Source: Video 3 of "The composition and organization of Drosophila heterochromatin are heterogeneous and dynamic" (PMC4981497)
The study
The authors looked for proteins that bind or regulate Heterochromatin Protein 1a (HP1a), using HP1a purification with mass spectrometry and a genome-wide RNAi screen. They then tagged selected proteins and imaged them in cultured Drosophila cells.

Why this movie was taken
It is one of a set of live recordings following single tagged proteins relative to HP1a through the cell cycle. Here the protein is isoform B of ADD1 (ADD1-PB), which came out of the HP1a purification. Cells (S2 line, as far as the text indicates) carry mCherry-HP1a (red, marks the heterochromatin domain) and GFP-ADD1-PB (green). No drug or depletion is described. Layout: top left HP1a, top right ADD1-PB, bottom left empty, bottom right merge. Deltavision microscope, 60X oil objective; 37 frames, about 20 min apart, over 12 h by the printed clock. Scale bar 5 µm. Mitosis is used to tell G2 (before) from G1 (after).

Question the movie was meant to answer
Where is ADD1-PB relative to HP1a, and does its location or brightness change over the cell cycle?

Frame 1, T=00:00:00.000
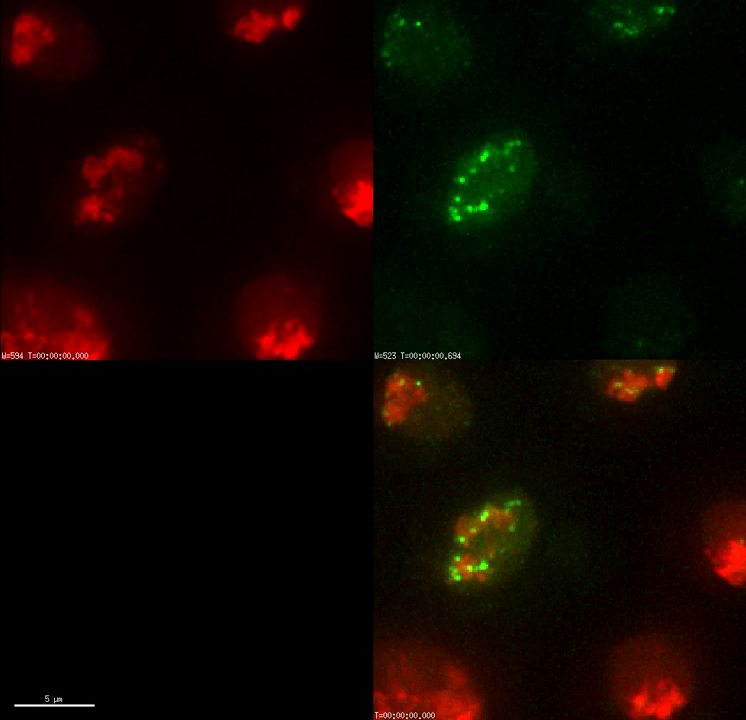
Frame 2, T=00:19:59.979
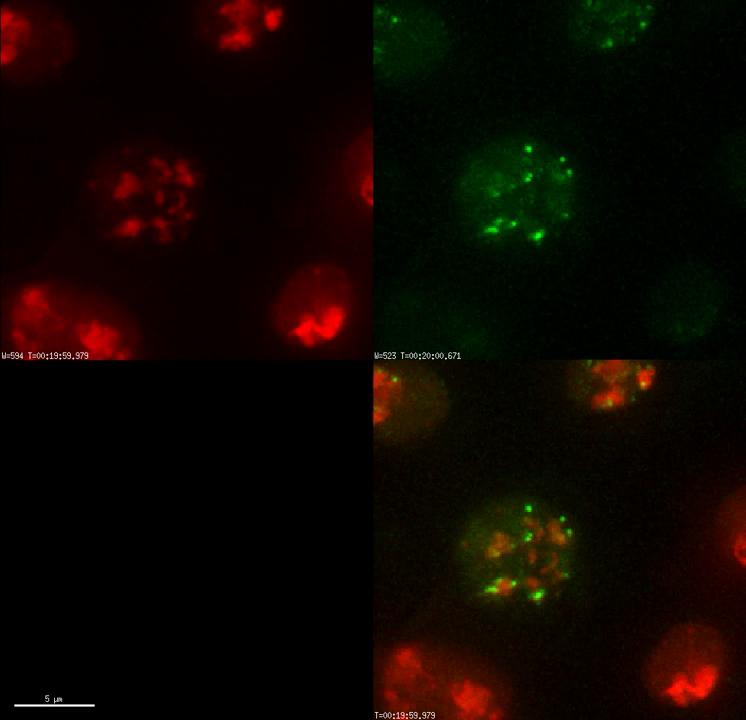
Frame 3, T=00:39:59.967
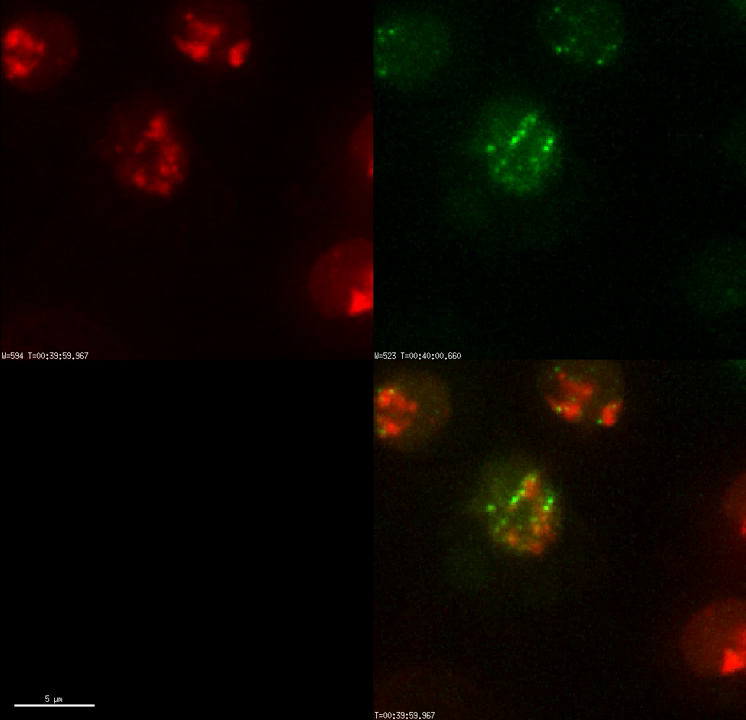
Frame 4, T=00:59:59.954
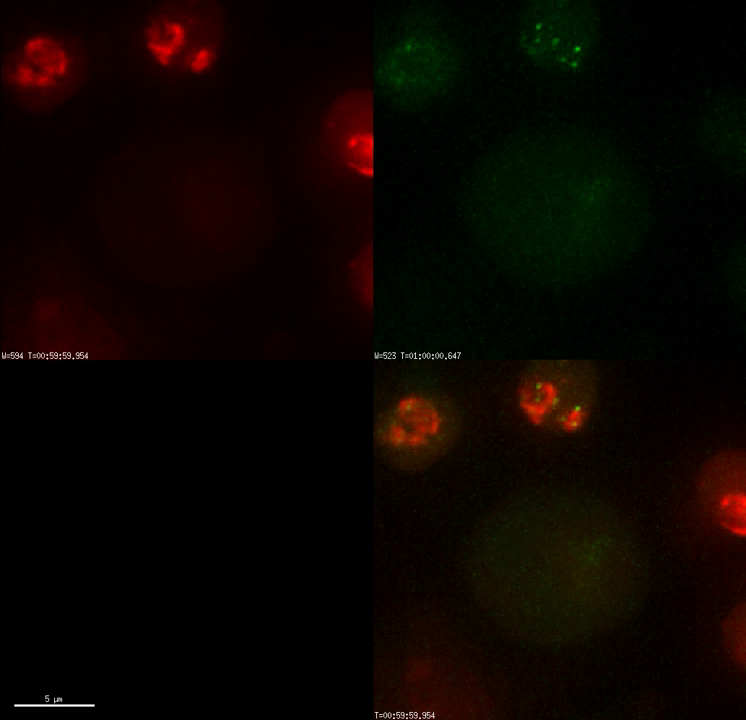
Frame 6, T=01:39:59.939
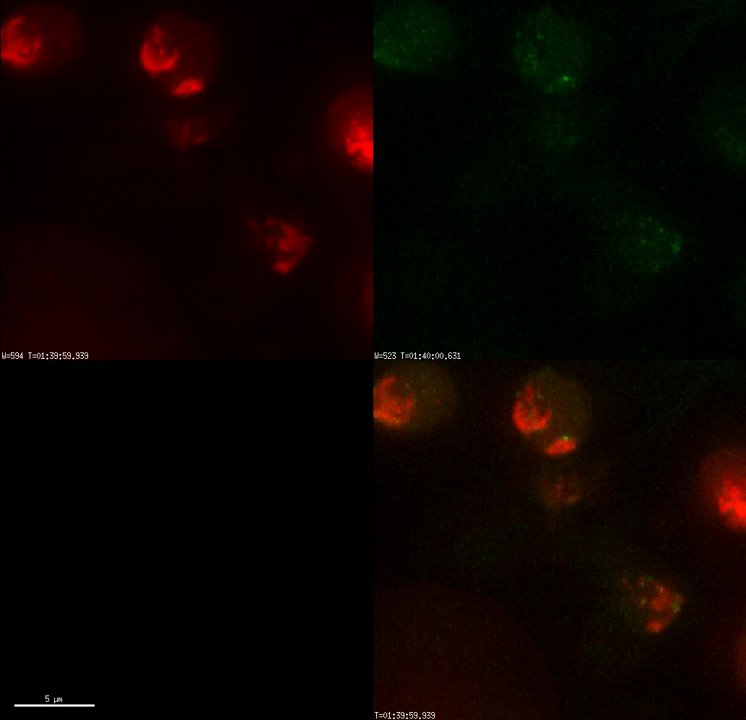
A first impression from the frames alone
ADD1-PB marks discrete sites, often at HP1a borders, instead of filling the HP1a domain. Seen: the mother has a dozen or more foci, and the upper daughter has about ten late in the recording. Foci rim or stud the HP1a domain, including beaded rows (frames 3, 15, 25-33), while much HP1a-dense chromatin carries none and a few foci lie apart from HP1a. Background and established knowledge: ADD1 came from an HP1a purification, and ADD domains can read H3K9me3, so fairly even coverage might be expected. Inference: something beyond HP1a or H3K9me3 density selects the sites, such as a satellite repeat, a boundary state or a partner protein. The sites recur across cells and move with the chromatin, which suggests fixed addresses.

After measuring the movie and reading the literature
ADD1-PB dots heterochromatin rather than coating it evenly
In the five fly-cell nuclei that could be measured, the heterochromatin protein ADD1 (form B) sits in a few bright dots on and around the HP1a domain over a faint general coating, as the paper that made the movie already says.

What is not shown comes first. The movie cannot say what places ADD1-PB: there is no DNA-sequence marker, no H3K9me3 image, no mutant and no depth information. And the proposal that the dots have fixed addresses did not pass its test. With nuclei aligned on HP1a, dot patterns 20 minutes apart correlate at only about 0.10 in both daughters (null 0.02-0.05), and near null at two hours. HP1a's own fine structure keeps 0.36-0.48 at 20 minutes, and a rigid control gives 0.90-0.93. Rolling or dim dots could produce this, so fixed sites are unproven rather than disproved.

What is seen: a protein that came out with HP1a might be expected to coat the same chromatin. In 5 of 5 nuclei it does not do so evenly. Its correlation with HP1a inside the domain is below a noise-matched proportional simulation in 74 of 74 nucleus-frames (0.15-0.31 observed, 0.97-0.98 simulated). The same measure on Lhr, Oddjob and FK506-bp1 gives 0.70-0.78, so it sees even coverage; HP2 and XNP, 0.32 and 0.37, are as patchy as ADD1-PB. Three of the five nuclei are one mother and her daughters, so the sample is small.

Two descriptions need trimming. 'Instead of filling' is too strong: away from dots, HP1a chromatin still has about 1.5 times the green of the nucleoplasm beside it, partly perhaps bleed. 'Often at borders' holds statistically in 1 of 4 nuclei (50 of 100 dots, 35 expected), and even there it depends on where the edge is drawn. The display is flat, hiding dots above and below. The finding that dots ignore HP1a density is also imperfect: a one-pixel channel shift moves the mother's dots from the 47th to the 71st percentile, and FK506-bp1 dots lie at 0.64.

So something beyond HP1a amount probably shapes the dots in these cells; repeats, modified HP1a, cooperative assembly and the tag all remain.

The source paper already reports it. Figure 7-figure supplement 2 uses these very cells and says ADD1-PB forms focal subdomains that abut and overlap HP1a, mainly at the boundary in G2. The text adds weaker broad enrichment, Figure 7 draws it, and Figure 8 and the Discussion give the models and ask about fixed sites. Later papers opened link dADD1 to HP1a, chromocenters and D1 without explaining the dots.

Verdict: real dots, doubtful border preference, unproven addresses, already in the source paper.

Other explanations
All untested in this movie.
1) Repeats recruit ADD1-PB, through its extra MADF domains or a partner (about 0.4, inferred). For: isoforms A and B differ in pattern and b has MADF domains that a lacks; ADD1 co-purifies with satellite-binding D1 in embryos. Against: weak persistence; centromere and telomere markers excluded by the authors, data not shown.
2) Cooperative assembly or modified HP1a at variable sites (about 0.35, inferred). For: Figure 8 models B and C; weak persistence. Against: depth movement could mimic that.
3) Foci promoted by tag or overexpression (about 0.2). For: the lower daughter dims with fewer foci and the upper brightens with more; some tagged proteins in the paper change pattern with tag or level. Against: small foci persist in dim daughters; authors argue tagging reproduces published patterns for other proteins.
4) Channel offset, noise or compression (<0.05). Against: foci recur in all 5 nuclei, and noise alone would leave 0.97-0.98 correlation.

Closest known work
PMC4981497 (opened; source and nearest): same cells, same claim, same general inference. Left as new: only our counts, the doubtful edge bias and the weak persistence.
PMC4249797 (opened): dADD1 binds HP1a and dATRX, at polytene chromocenter and bands; no live S2 foci.
PMC7092677 (opened): overexpressed dADD1 a or b alters HP1a; b has MADF domains.
PMC11734925 (opened): ADD1 co-purifies with D1 in embryos; no ADD1 localization found in the passages read.
PMC10671109 (opened): review; XNP focus at decondensed satellite near pericentric chromatin.
PMC4083088: tried, not in the open collection.

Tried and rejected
Strict edge address: rejected (simulation 100% at the edge, real about 32-60%). Foci only where HP1a is densest: not favoured (simulated percentile 0.75-0.78; real 0.47-0.65, but 0.71 in the mother after a 1 px shift). Noise hiding proportional coverage: rejected (74/74). Channel offset as cause: unlikely. Fixed sites: little persistence, not excluded. The first lower-daughter track lost the cell after frame 15 and was redone. Mitotic frames at gain 4 show faint spots on separating chromosomes in frame 5, as the paper says.

